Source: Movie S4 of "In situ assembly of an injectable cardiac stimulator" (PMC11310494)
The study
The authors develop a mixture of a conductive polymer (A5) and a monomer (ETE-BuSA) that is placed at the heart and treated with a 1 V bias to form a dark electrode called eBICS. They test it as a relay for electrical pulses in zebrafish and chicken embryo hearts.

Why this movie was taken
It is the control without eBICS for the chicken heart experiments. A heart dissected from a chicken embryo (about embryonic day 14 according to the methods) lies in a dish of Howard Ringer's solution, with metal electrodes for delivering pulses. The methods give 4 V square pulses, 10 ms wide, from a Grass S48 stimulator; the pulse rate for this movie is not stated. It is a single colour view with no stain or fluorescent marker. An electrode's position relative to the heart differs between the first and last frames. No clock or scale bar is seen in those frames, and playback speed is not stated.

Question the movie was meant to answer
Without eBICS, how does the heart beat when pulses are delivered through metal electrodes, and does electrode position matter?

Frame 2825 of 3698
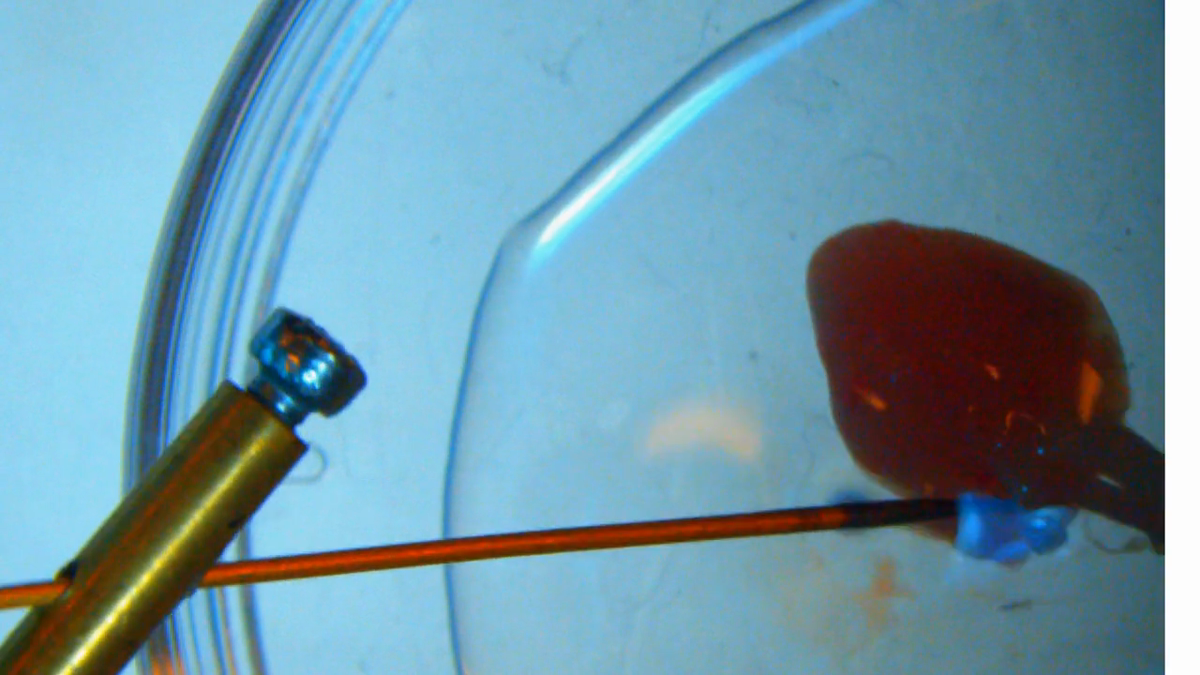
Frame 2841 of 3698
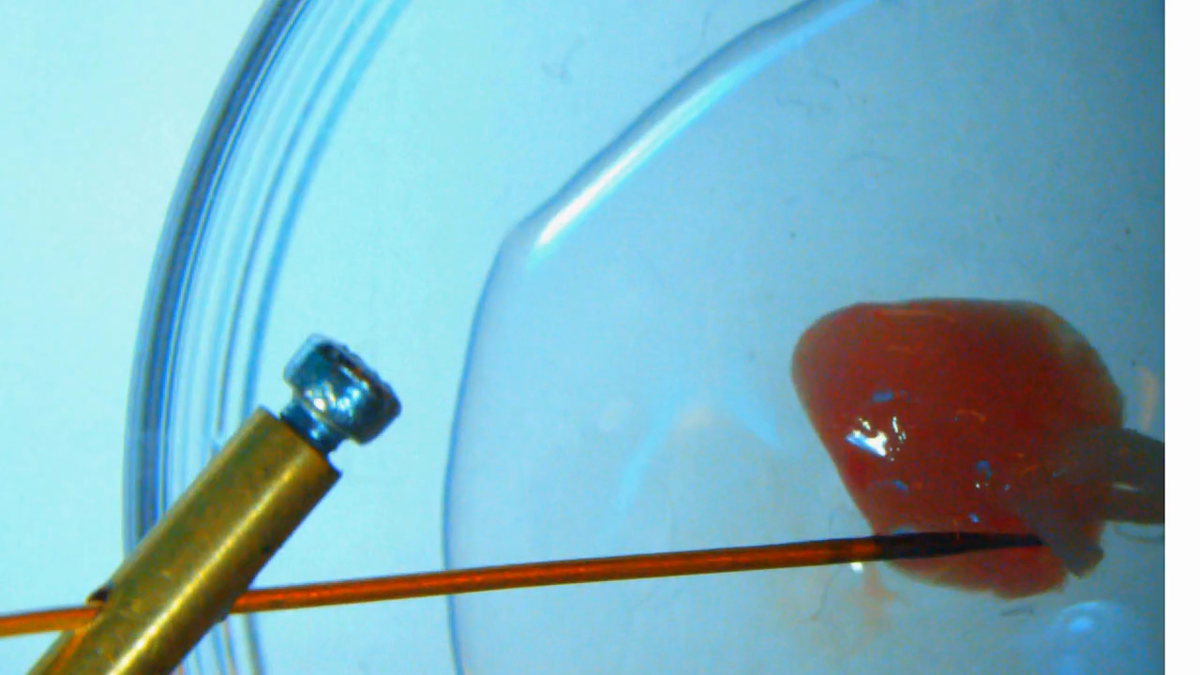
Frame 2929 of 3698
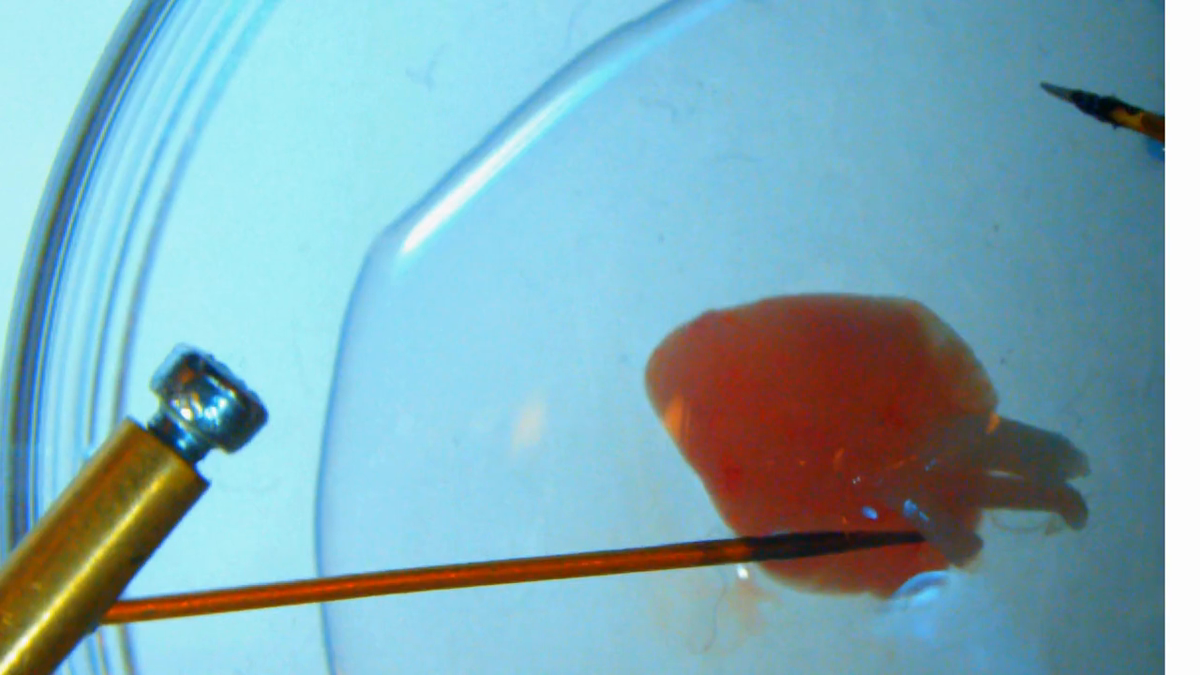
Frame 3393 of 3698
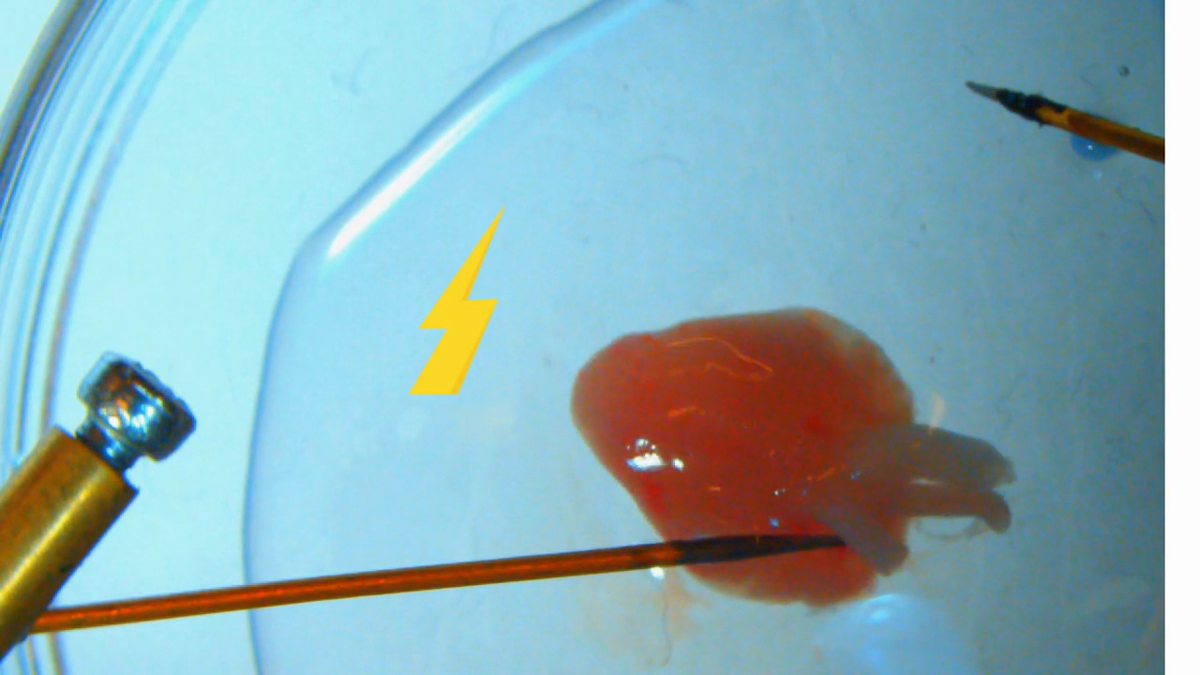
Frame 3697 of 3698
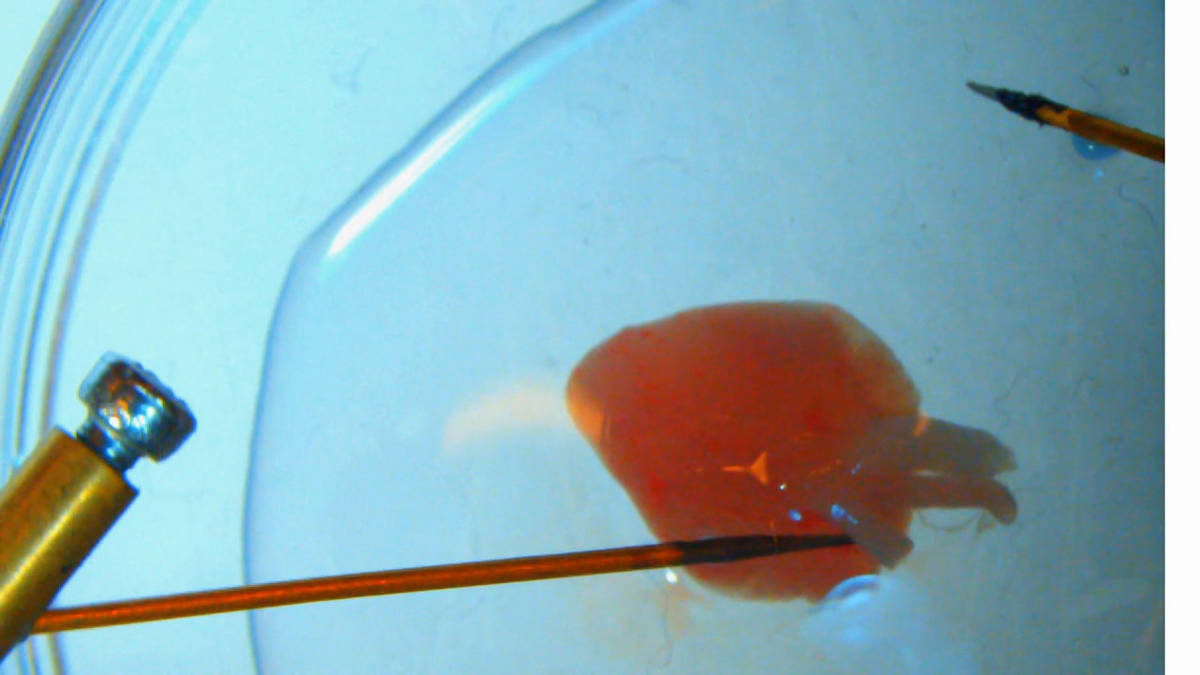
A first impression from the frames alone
The fast run slows before the stimulation symbol ends, with no clear step at its end. The noted contraction times give a mean gap of about 24 frames from 3067 to 3361 (about 20 at the start). The gaps are then about 35, 28, 35, 28, 42 and 35 frames, and beating stops after 3564. The slowing starts before the symbol goes off (about 3445-3450), and the gaps hardly change across that point. Fixed-rate one-to-one capture should give constant gaps and a break at the end. Other readings are a self-limiting burst started by pulses or contact (triggered activity, calcium loading), progressive loss of capture, hand-timed pulses, or a symbol that does not match the pulse train. The small alternation between gaps may be sampling error.

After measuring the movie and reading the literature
Paced chick heart slows before stimulus symbol ends
In one run of 19 fast beats by an excised chick embryo heart, the beats were already spacing out while the stimulation symbol was still shown, and three clearly came after it vanished, so the run is not one beat per pulse of a steady train that ends with the symbol; the cause is untested because no pulses were recorded.

The test that would settle the cause, a recorded pulse train beside the beats, cannot be run on this movie. What follows is timing, from one run in one heart.

The excised chick embryo heart is nearly silent: nine spontaneous beats in the first 1795 frames, and no fast run during a first stimulation symbol with the electrode away from it. With the electrode across the base and motionless, nothing happens for 70 frames; then, as the second symbol appears, the ventricle beats fast.

I took beat times from the dominant motion component and checked parts by eye. There are 19 beats: 15 at or within the symbol, one straddling its end, three clearly after. With only every seventh frame, each onset is a bracket. Mean gaps must lie between 19 and 23 frames for beats 1-5, 28 and 33 for beats 12-15, and 35 and 40 for beats 16-19. With brackets widened for held images, a constant period misses by 15.9 frames overall and by a modest 2.0 inside the symbol; a change only at symbol-off misses by 5.2. Steady lengthening fits, but so does one step near frame 3326. Slowing before symbol-off is seen; smoothness is not shown, and the alternation is sampling.

The method recognises steady pacing: 25 zebrafish beats fit one period to within 0.4 frame. It also limits the claim. The other chick movie, S3, does not clearly repeat the pattern: its eight in-symbol beats still fit a fixed rate, and only its last beat, after the symbol, falls out.

Evidence against a simple pulse-driven after-run includes loose symbols (zebrafish fast beats end about 30 frames before symbol-off) and apparent closer beats while the electrode touched the apex with no symbol shown (untimed). The latter weakens the claim that contact alone does nothing, or points to unmarked pulses.

The paper reports stimulation on contact, and I found no chick pulse rate or beat timing. Excluded: one-to-one capture of a fixed train ending with the symbol. Open: a started run that runs down, an altered or hand-timed train, a faster train losing capture, or a contact effect. Nearest opened work is guinea pig post-pacing rhythm, where control hearts gave only delayed beats, and rabbit pacing, where electrical capture was sustained. The value is mainly a caution: faster beating under a symbol is not by itself proof of capture.

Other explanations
1. Pulses not at a fixed rate (dial turned or pulses by hand), with a symbol that ends before the train: about 30%. For: no chick rate is stated, and the symbol is loose (S4's first beat precedes the first symbol frame kept; S1's fast beats stop about 30 frames before symbol-off). Against: no direct evidence; S1 is steady; the symbol would have to end over 110 frames early.
2. Fixed faster train with fewer beats per pulse as it goes on: about 17%. For: incomplete relaxation early, and brackets too coarse to exclude a fast train. Against: it also needs the train to outlast the symbol by over 110 frames.
3. Mechanical contact started or sustained the run: about 10%. For: the apparent closer beats during apex contact without a symbol (untimed). Against: 70 quiet frames with the electrode still in place.
4. Playback ramp, held frames or aliasing: about 6%. For: relaxation is also slower late in the run, as a ramp would give. Against: the same is expected at slower rates; an alias needs an 8-10 frame period, shorter than a spontaneous contraction of about 14-20 frames.
5. One-to-one capture of a constant train ending with the symbol: about 2%; rejected.

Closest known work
Nearest: PMC4332283 (opened), guinea pig hearts after rapid ventricular pacing. Same: rhythm of beats after pacing stops. Differs: adult mammal, ECG, known pulse times; control hearts gave only delayed recovery beats, and early triggered beats needed digoxin or high calcium. Left as new: only the case, one chick embryo heart with a slowing run across the symbol's end.
PMC5400084 (opened): rabbit heart; mechanical pacing loses one-to-one capture after a finite number of beats, electrical pacing at the same site lasts 200 cycles at the tested rates. Same: pacing that fails during a train. Differs: mechanical, not electrical, loss; no run outlasting the stimulus described in the passages read.
PMC7552607 (opened): chick embryo atrial and ventricular fragments beat on their own with region-specific intervals; no pulse-started run in the passages read.
PMC6928245 (search opening only): model of triggered activity in Purkinje cells; a mechanism lead.
PMC11310494 (source, passages): reports activation on contact.

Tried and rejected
Heart area, left edge and highlight size were noisier. The first component region touched the symbol and was narrowed. Constant period and a single rate change at symbol-off were rejected; a step near 3326 was not. Reopening S4 for denser frames was refused. Beats during apex contact (1849-2113) were not timed; no calls were left. Conversion to seconds was not relied on: S1's 14.4 frames equals 2 Hz at about 29 frames per second only if S1 used the 2 Hz quoted for zebrafish. Seven searches found no match; that cannot show absence.

